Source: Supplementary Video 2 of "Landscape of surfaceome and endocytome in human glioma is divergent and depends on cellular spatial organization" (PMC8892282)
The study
The authors develop a method to tag proteins exposed on the surface of glioma cells and tumours with biotin, and to profile separately those at the surface and those taken up by the cell, in flat cultures, spheroids and tumour tissue.

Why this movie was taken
It is part of testing the labelling method in living cells. U3082 patient-derived human glioblastoma cells, transfected with CD63-mCherry (an endolysosomal marker, not shown here), were surface-biotinylated with a reagent that does not cross the membrane. Endocytosis was induced 45 min before filming began. Green shows biotinylated proteins; the fluorescent reagent used for live imaging is not stated. Single panel, a zoom on the top right part of one cell, on a confocal with Airyscan detector. Stated rate is one image every 11 s for 27 min; this file has 75 frames, so about 22 s per frame if evenly spaced. The printed clock runs from 0 to 27 min of imaging. No scale given.

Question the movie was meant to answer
Where in the cell are the biotin-labelled proteins, and does their distribution change over the filming period?

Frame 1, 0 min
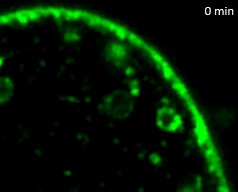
This glioblastoma cell continually turns over its surface: patches of plasma membrane pinch inward by clathrin-dependent routes, clathrin-independent routes or macropinocytosis, and the vesicles fuse into sorting endosomes. From there, as known from other cells, proteins recycle to the surface, often through tubules, or move on to late endosomes and lysosomes, where CD63 resides. The biotin reagent cannot cross the membrane, so tagged proteins mark what was once exposed outside, and the movie asks where that cohort goes.

After 45 min of permitted uptake, the cohort is already split. Most of the label still lines the plasma membrane as a continuous rim, with brighter patches that could be folds, clustered proteins or vesicles just beneath it. Inside, labelled proteins sit in many small puncta, probably endosomes, and in a short tubule-like element that may be a recycling carrier or a row of vesicles. Larger compartments carry label around a dimmer lumen, most clearly the ring near the cell edge, which places the proteins mainly in the limiting membrane. CD63 is not shown here, but in the companion recording of this field it follows the same ring, so some tagged protein has already reached an endolysosome. A larger body deeper in is full of CD63 yet carries only faint biotin, so endolysosomes differ in how much surface-derived protein they hold. Small puncta against some compartments could be docking or budding; one frame cannot show direction of traffic.

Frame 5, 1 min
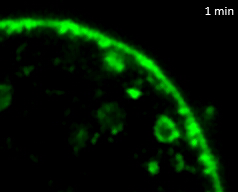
The cell's endosomes are moving on two timescales, while the label stays split between surface and interior. Large compartments remain recognisable throughout the interval, as expected for bulky organelles hindered by the crowded cytoplasm and cortical actin. Small puncta rearrange too fast to follow individually, which fits known motor-driven runs on microtubules, though passage in and out of the thin optical section would look similar.

The diffuse body just beneath the plasma membrane becomes a crisp ring and then a patch again. It is therefore another hollow compartment with biotinylated proteins concentrated in its limiting membrane, probably bobbing through the focal plane rather than filling and emptying. It nearly touches the surface, but no opening or fusion is visible. Deeper in, a compact, bright punctum replaces a string of weaker ones; clustering, fusion or a new arrival could each explain it.

The surface rim remains continuous, with no clear net uptake. It shifts inward together with the larger endosomes. In the companion view of the whole cell, opposite margins both begin to move inward while material stuck outside hardly moves, so the cell is probably tightening rather than drifting across the field.

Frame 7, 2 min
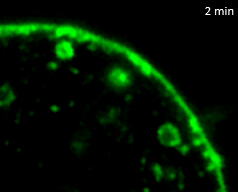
The endosomes are now making contacts that could exchange biotinylated proteins. The compact, bright punctum moves outward to touch the large compartment beneath the membrane, then is no longer seen separately as a bright spot appears within that compartment's outline. This fits docking, perhaps followed by fusion, but the punctum could simply lie above or below it.

A second hollow compartment becomes sharp just under a bright patch of plasma membrane. A newly pinched-off macropinosome would look like this, but a faint haze already lay there, below the rim, so an existing compartment probably moved into focus; no neck to the surface is seen. The persistent ring near the edge has a thickened wall where a punctum now abuts it, compatible with budding or docking.

Outside, labelled material briefly appears as a short rod, probably part of a surface protrusion. The rim remains continuous, so local traffic continues without an obvious shift from surface to interior.

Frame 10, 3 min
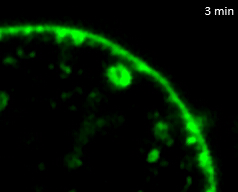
The endosomes keep changing shape, and one briefly takes the form expected of a sorting endosome. Near the persistent ring, a rounded body carries a thin, labelled tail, then a compact oval lies in about the same place some 20 s later. In other cells such tubules draw recycling membrane proteins away from the endosome body, so the tail may have pulled back, been cut off or tilted out of the section; its fate is not visible.

The large compartment beneath the membrane is again a crisp ring, with one side of its wall brighter. That suits a docked or merging punctum more than one merely passing over it, but the patch is not seen continuously and fusion remains unproven.

The second hollow compartment disappears within one frame interval. Fusion with the plasma membrane is possible, but no opening is seen and leaving focus is likelier. A bright punctum stays close beneath the rim, perhaps tethered in the cortex or still attached as a fold. The rim remains strongly labelled, with no clear net internalisation.

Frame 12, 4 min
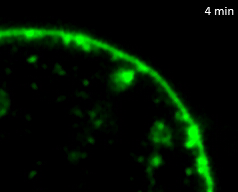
The large endosomal compartment beneath the membrane is probably an endolysosome with a separate, biotin-rich structure held against it. The bright domain lies on the cell-interior side of the ring, then within about 40 s sits on the side facing the plasma membrane, while the rest of the compartment blurs. In the companion recording of this field, CD63 traces a whole ring with an open lumen at these moments, and the bright biotin patch lies at or just beyond its edge with little CD63. That favours a docked vesicle, or a CD63-poor patch bulging from the wall, over a punctum merely passing by. The two channel images may be some seconds apart, so movement could contribute to the offset.

The persistent ring nearby now shows a wider outline studded with puncta. Fusion could enlarge it, but a section nearer its equator would look the same. The compact oval beside it becomes a rounder body trailing a faint chain, either a tubule or separate vesicles.

The punctum under the rim now joins a bright membrane patch, consistent with docking or an attached fold; fusion is not resolved. Surface label persists, with no clear net uptake.

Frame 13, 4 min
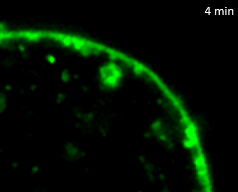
The large compartment beneath the membrane is being pushed or pulled about as one unit. In about 20 s it slides along the cortex by roughly half its own diameter and sharpens from a blur back into a ring. CD63 in the companion recording already outlined a hollow ring before the slide, so the earlier blur was not filling of the lumen. A bright domain is again on the side facing the cell interior. This may be the same attached vesicle or wall patch rocking back, but after so large a step between images its identity is uncertain.

The compartment now lies under a small inward bump of the plasma membrane, with faint label between them. This could be a tether or neck, but the bump was already there, and blur between two bright membranes would look similar.

The persistent ring near the edge breaks into an oblique row of puncta, and the rounder body beside it is no longer distinct. Fragmentation is possible, though a section grazing the compartment's wall is likelier. The surface rim keeps its label.

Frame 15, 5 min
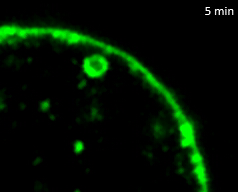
The large endosomal compartment slides about three-quarters of its diameter along the cortex in under a minute, leaving behind the inward membrane bump it lay under. This argues against the bump being a fixed neck to the surface; any tether must be loose or movable. The compartment briefly looks filled, then sharpens into a well-defined ring, so its lumen persists. Its bright domain is now a broad arc along the interior-facing wall. A docked vesicle merging and spreading its biotinylated proteins through the membrane could produce this, but so could a section closer to the equator. A small elongated carrier lies just beside it, with no visible connection.

The inward folds of the plasma membrane nearby flatten without a visible vesicle being released, suggesting transient folding or a change of focal plane rather than completed uptake.

Deeper in, a diffuse labelled body becomes a compact, bright punctum as the persistent ring near the edge fades to haze; both could reflect movement in depth. Surface label remains strong, with no clear net internalisation.

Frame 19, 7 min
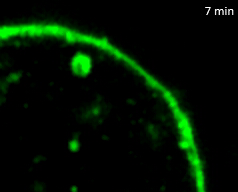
The large endosomal compartment keeps its protein-rich domain while that domain swings round the wall, which makes the merging and spreading I proposed earlier less likely. The broad interior-facing arc gathers into a compact patch, which moves over about a minute to the wall's flank. The organelle probably rolled, or an attached vesicle slid around it. Partway through, the wall carries a short, blunt point beside this domain. It could be a budding tubule or a docked vesicle, but it is gone within about 20 s, and no release is seen.

The compartment also slides further along the cortex, stretches briefly toward the plasma membrane, then looks smaller with its lumen mostly hidden. Shrinkage by membrane removal is possible, though a section off its equator would look the same. A deeper punctum dims to haze and sharpens again, showing how readily endosomes move in depth.

The plasma membrane raises a tiny outward spike, probably a small protrusion, and the rim keeps its label.

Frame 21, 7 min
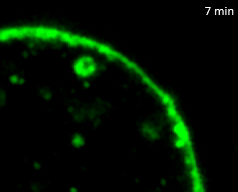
The large endosomal compartment is under shifting mechanical pull while its labelled membrane stays intact. Its hidden lumen reopens as an angular ring drawn to a point along the cortex, then the ring rounds up within about 20 s. A motor or cytoskeletal tether could pull out such a corner and let it relax, though tilt would also change the outline. The regained width argues against the lasting shrinkage I considered earlier.

Faint labelled buds or neighbouring vesicles touch the interior-facing wall while it is angular, and a separate punctum then sits just beyond that side. This fits release of a small carrier taking biotinylated proteins away, but no connecting neck is seen and an approaching vesicle would look the same. The drawn-out corner lies elsewhere on the wall, so it is not the obvious source.

The tiny outward spike is gone, so that protrusion was short-lived or left focus. Paired bright bodies persist against the inner side of the rim, suggesting stable folds or tethered vesicles rather than rapid uptake.

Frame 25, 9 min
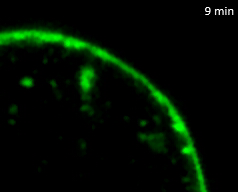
The large endosomal compartment now sends out a tubule, the clearest sign yet of membrane sorting. Its protein-rich domain settles on the wall facing the cell interior, where the membrane first comes to a point, and about 40 s later a thin, curved tube extends from that end to a diffuse labelled body deeper in. Kinesin or dynein pulling along a microtubule probably drew it out. On macropinosomes in other cells, tubules bearing retromer and a motor-binding adaptor carry membrane cargo away (PMC8325962), which would make the bright domain the exit site. In the companion recording, however, CD63 also concentrates at this end and fades along the tube. The domain is therefore not simply a recycling patch that excludes endolysosomal protein, although the distal tube may carry less of it.

Within about 20 s only faint beads remain along that path. Fission is plausible, but the tube may have tilted out of the section. The compartment has moved inward and looks narrower, with its lumen hidden; lost membrane or an off-centre section could explain this. The punctum I thought might be a released carrier lay where the point formed, so it may have been docking or part of an early tubule.

The paired bodies beneath the rim separate along it, so they are two distinct structures, both still held at the cortex. The rim stays strongly labelled.

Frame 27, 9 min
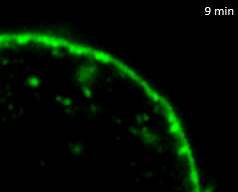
The large endosomal compartment is probably still sending membrane inward along the same route. A thin, straight, labelled element reappears in line with its protein-rich end, so the earlier beads need not have meant fission: the tube may have tilted, or a new one or a passing carrier followed the same track. About 20 s later a compact, elongated carrier sits just below that end while the compartment fades to haze. In the companion recording, neither the thin element nor this carrier shows CD63 above background, whereas the faded compartment still does. That fits surface-derived proteins leaving without CD63, but an unrelated vesicle would look the same, and the channel images may be seconds apart. It also makes it less likely that the whole bright end, which held CD63, broke off as this carrier. The general dimming is better explained by the body sinking out of focus, since losing one domain would not dim the whole wall.

A small, faint loop now hangs from the inner side of the plasma membrane. It could be a forming macropinosome, a membrane fold or an endosome coming alongside; a single view cannot tell. The rim remains strongly labelled, with no clear net uptake.

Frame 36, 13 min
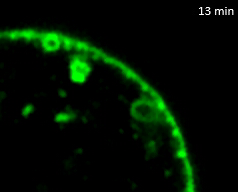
The cell is probably either taking in a patch of surface or folding it. A thickened stretch of plasma membrane opens over roughly two minutes into a crisp ring that then bulges inward, still joined to the rim in this view. Its wall is about as bright as the membrane and, in the companion recording, shows no CD63 above that of the rim. This fits a forming macropinosome or a surface fold better than an endolysosome brought alongside; a docked early endosome remains possible. It may be the faint loop noted earlier. No neck or release is visible.

The large endosomal compartment recovers its brightness, with CD63 still in its wall, so its fading was mainly focus and the protein-rich domain was probably not lost as a carrier. At about 11 min it briefly extends a second thin tail from its interior-facing end, again without detectable CD63, as label also links its other side to the rim. Membrane therefore seems to be drawn repeatedly from the same region.

Farther along the cortex, haze resolves into a wider compartment with a thin, dim wall and no detectable CD63. It is unlikely to be an older endolysosome that has sorted its proteins away; an early compartment or a surface invagination cut away from its mouth is likelier. Deeper, two elongated carriers appear, one with a faint tail. The rim shows no clear net loss.

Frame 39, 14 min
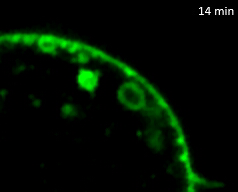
The large endosomal compartment pulls away from the cortex, and biotinylated proteins may be left behind at the surface. A labelled bridge joins it to the plasma membrane for about 40 s, then a gap opens and a punctum remains beneath the rim. A stretched tubule that broke would do this, with the punctum perhaps a recycling carrier, but so would a separate vesicle lying between them. The compartment's lumen opens, then is hidden again, while short points form on its wall, consistent with continued pulling.

The dim-walled compartment slides along the cortex toward it and rounds up into a crisp ring, clear of the rim in this section. It is probably a closed, mobile organelle, though a link to the surface above or below the section cannot be excluded. It still shows no detectable CD63 while the brighter compartment does, so the two are different kinds or ages of compartment. The ring in the rim stays attached for over a minute, flattening slightly without release, so completed uptake remains unshown.

The cell also shows a thin labelled protrusion, probably a filopodium or retraction fibre, appearing within about 20 s by growth or by entering focus. The deeper carriers shorten and dim, probably leaving focus.

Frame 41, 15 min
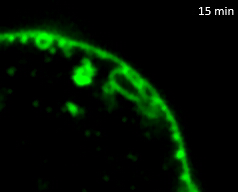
The dim-walled endosomal compartment is reshaped as it meets the plasma membrane and neighbouring compartments. Within about 40 s its ring stretches into a long oval pressed along the cortex, while its lumen stays open. Such quick flattening suggests a slack membrane deformed by crowding or cytoskeletal pull, although a change in section could contribute. Smaller hollow profiles now lie between it and the rim, and another small ring abuts its interior side. These could be docked endosomes or membrane folds; shared walls do not prove fusion, and no opening to the surface is visible.

The brighter compartment extends a blunt bud toward the cortex as the punctum beneath the rim fades. That weakens my idea of material left at the surface: the punctum may have rejoined this compartment or left focus. Its brightest domain still faces the interior.

The ring in the rim becomes rounder, compatible with a forming or docked vesicle, but remains attached. Surface label persists without clear net uptake.

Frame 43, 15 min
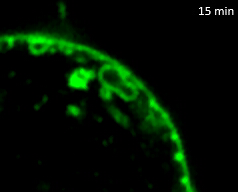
The dim-walled endosomal compartment is being squeezed at its middle. Over about 40 s its smooth oval becomes a peanut shape, with a wide lobe toward the brighter compartment and a narrow one behind, and a notch facing the plasma membrane. A constriction that precedes fission would look like this, but so would fusion with the small hollow profile lying beside it near the rim, which is no longer separate, or crowding against the cortex. Label still seems continuous around both lobes, so division has not been shown.

The small body on its interior side becomes more compact, and the haze beneath resolves into an elongated, faintly hollow carrier, briefly almost joined to it and then separated by a dim gap. This could be a sorting tubule detaching, or a neighbour entering focus.

The brighter compartment's blunt bud now points toward the dim-walled one instead of the cortex, leaving a narrow gap; contact is possible, but transfer is not visible. The ring in the rim flattens again without release, and the surface keeps its label.

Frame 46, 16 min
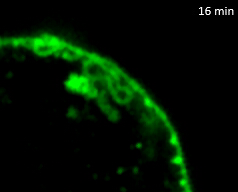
The two large endosomal compartments now come into contact, though they do not visibly mix their membrane proteins. The brighter one sends a short bridge to the dim-walled one, and within about 40 s the gap between them fills with weakly labelled membrane enclosing small lumens. Docking or a narrow fusion could produce this, but the wall brightness stays different. In the companion recording CD63 also stays in the brighter compartment, with none above background in the bridge or the dim walls. Free, extensive exchange of membrane proteins is therefore unlikely so far.

The dim-walled compartment first loses its notch and stretches into a narrow oval, so the earlier pinch was not committed fission. It then appears as several hollow profiles, with a small round one at the far end: division, folding or overlapping neighbours are all possible. The elongated carrier joins the small body into one hollow tube reaching the cluster, which weakens my idea that it was detaching.

A thin labelled strand standing off the cell surface, separate from the protrusion noted earlier, shortens and disappears, consistent with retraction or loss of focus. The ring in the rim remains attached, and surface label persists.

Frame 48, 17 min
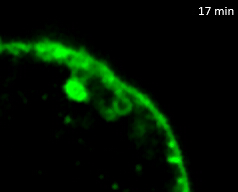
The brighter endosomal compartment separates from most of the cluster with its strong label intact, so the earlier contact was probably docking or a brief narrow connection rather than full fusion. Within about 20 s it changes from a lobed body to a compact, rounded one, and its bridge breaks into faint specks. Losing the outside pull would let its membrane round up, although its lumen is now almost hidden.

About 20 s later, thin strands span from this compartment to the thickened cortex around a small dim space. They could be recycling tubules or tethers, but the cluster's weakly labelled wall ran here before and may simply remain in section.

The small round profile at the far end stays a crisp ring while the dim-walled membranes around it fade. It is therefore probably a separate closed organelle, either a division product or a neighbour. The elongated carrier shrinks to a diffuse body against it.

The ring in the rim loses its lumen within a broader bright band; collapse is possible, but a tilted membrane is likelier, and no release is seen.

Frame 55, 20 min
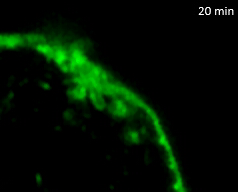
The endosomes crowd together beneath one stretch of plasma membrane and end as a fan of tubules and lobes converging on it. The brighter compartment frays into short points, then dims and sinks into this mass over about two minutes, so its wall no longer stands out from its neighbours'. Fusion could dilute its biotinylated proteins into shared membrane. However, in the companion recording its CD63 disappears over the same period without rising in the neighbouring walls, while an endolysosome elsewhere stays bright. Movement out of the section is therefore the simpler explanation.

The round profile is joined by a second ring, which sharpens from deeper haze. Neither shows detectable CD63. They briefly abut; then a single ring remains, its lumen closing to a patch. Fusion is possible, though loss of one from focus is simpler. The thin strands seen earlier probably outlined another hollow compartment, since they briefly became a ring.

Overhead, the cell edge flattens, a small spike gives way to haze, and a second membrane layer appears alongside, suggesting surface folding or ruffling. This would thicken the labelled rim without adding protein, so net uptake or recycling cannot be judged here.

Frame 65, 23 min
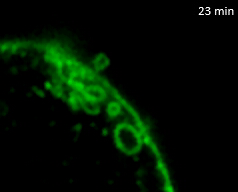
The endosomal crowd resolves into separate closed outlines, and a compartment farther along the cortex becomes the largest, clearest ring so far. It comes not from the patch left when a lumen closed earlier, which reopens nearer the crowd within about 20 s, but from a hazy body beyond it. A bright, neck-like bud on this body points toward the neighbouring compartment for about 40 s, then is gone. Its labelled wall rounds up and its lumen opens, but at about 22 min it looks smaller and dimmer for one frame before widening again and finally becoming oval. So quick a reversal favours movement through focus as the main cause of the apparent growth, although vesicle fusion could add membrane. In the companion recording its wall shows no detectable CD63, while an endolysosome elsewhere remains visible, so it is probably an early compartment or a surface-derived vacuole.

The plasma membrane comes to meet this compartment: the cell edge moves steadily inward while the ring shifts to and fro without following it, ending in contact without a visible opening. The whole outline of the cell tightens over this period, so this is not local suction toward the ring.

Nearby, a lobed body becomes a smaller ring, and the cluster shows several distinct walls, arguing against merger into one shared membrane. A small hollow profile appears outside the rim at the end, perhaps a bleb, surface fold or docked extracellular vesicle. Surface label persists.

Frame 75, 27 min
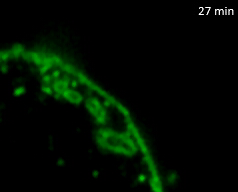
The endosomal crowd loosens, and biotinylated proteins end the movie in separate compartments while still lining the plasma membrane. The largest ring narrows to an irregular profile within about 20 s, then appears as a small ring beside a diffuse body. About a minute later, a broad, flattened compartment spans both positions. Fusion could join them, but one deformable organelle tilting through focus explains both changes, and it weakens my suggestion that vesicle fusion enlarged the ring.

Much of the cluster separates from the cortex, opening dim spaces dotted with puncta. Thin labelled strands briefly cross these spaces to the rim, as membrane tethers or tubules would, though they may instead be walls of neighbouring compartments. By the end most are gone.

The hollow profile outside joins the rim and flattens into it, favouring a bleb or surface fold over a docked vesicle.

About 72 min after uptake began, labelled proteins remain at the surface and in endosomal membranes. They move and reorganise continually, without a clear net shift inward.

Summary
The glioblastoma cell takes in surface membrane, and its endosomes sort the proteins that come with it. As known from other cells, these proteins either recycle to the surface or pass to late endosomes and lysosomes. By 0 min, after 45 min of uptake, biotinylated proteins already lay along the plasma membrane, in small puncta and in the walls of hollow compartments, some of which carry CD63 in the companion recording of this field. Through 9 min, one large CD63-bearing compartment slid beneath the cortex, then extended a tubule inward, suggesting sorting; a second thin tail left it at 11 min. By 13 min, a labelled ring hung from the rim, a possible macropinosome whose release was never seen. From 14 to 17 min, a dim-walled compartment without detectable CD63 stretched, pinched and touched the brighter one, without clear mixing of either marker. At 20 min, compartments crowded under the membrane; by 23 min, separate rings were clear again. Throughout, the cell edge moved inward, and the companion view shows the whole cell's outline tightening, its section falling by roughly a third while material outside stayed in place. At 27 min, labelled compartments lay beneath a still labelled, though dimmer, rim. Focus changes could explain many apparent fusions, fissions and losses.

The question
The movie answers partly. Labelled proteins are at the plasma membrane and in internal vesicles throughout, as the 0, 4, 9, 15 and 27 min frames show; hollow lumens at 4, 15 and 27 min place much of the internal label in limiting membranes. The companion CD63 channel places some of it in endolysosomes from the start, while many large hollow compartments that become prominent beneath the cortex from about 13 min show no detectable CD63. Local distribution therefore clearly changes. A net shift inward is not established: across the whole cell section the interior share of label does not rise. The rim dims by about half around most of the outline, so local uptake alone does not explain it; bleaching probably contributes. Early rim signal is partly saturated, CD63 bleaches or fades strongly, and one thin section cannot count total label. Uptake before filming is unseen.

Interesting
First, a CD63-bearing compartment sends out a biotin-labelled tubule near 9 min and another tail near 11 min. At 4 min its bright spot is poor in CD63 and may be a docked vesicle, whereas at 8 to 9 min CD63 gathers at the bright end that forms the tubule, so this is probably not one lasting domain. Later tubules and the nearby carrier show no detectable CD63, which could mean that surface proteins leave without it. I am confident of the tubule, less of its cargo selection. Imaging retromer or sorting nexins with CD63 in fast volumes, then depleting them, would test this.

Second, neighbouring compartments differ strongly at 15 min: one has bright biotin and CD63, the other a dim wall and no detectable CD63. The difference is clear. They probably differ in maturity or uptake route, and the dim one may even be a surface invagination. Rab5 and Rab7 markers, pulse-chase biotinylation and a fluid-phase dextran would separate these.

Third, large compartments gather beneath the membrane as the whole cell outline tightens. In other cells, released stretch or osmotic change stores spare membrane in invaginations and vacuole-like dilations (PMC4490354), and the same could happen here; macropinocytosis or crowding of existing endosomes are alternatives. I am confident of the smaller section, unsure of its cause and of any causal link. Volume imaging with a tension probe and dextran, plus osmotic changes and actin or macropinocytosis inhibitors, would distinguish them.

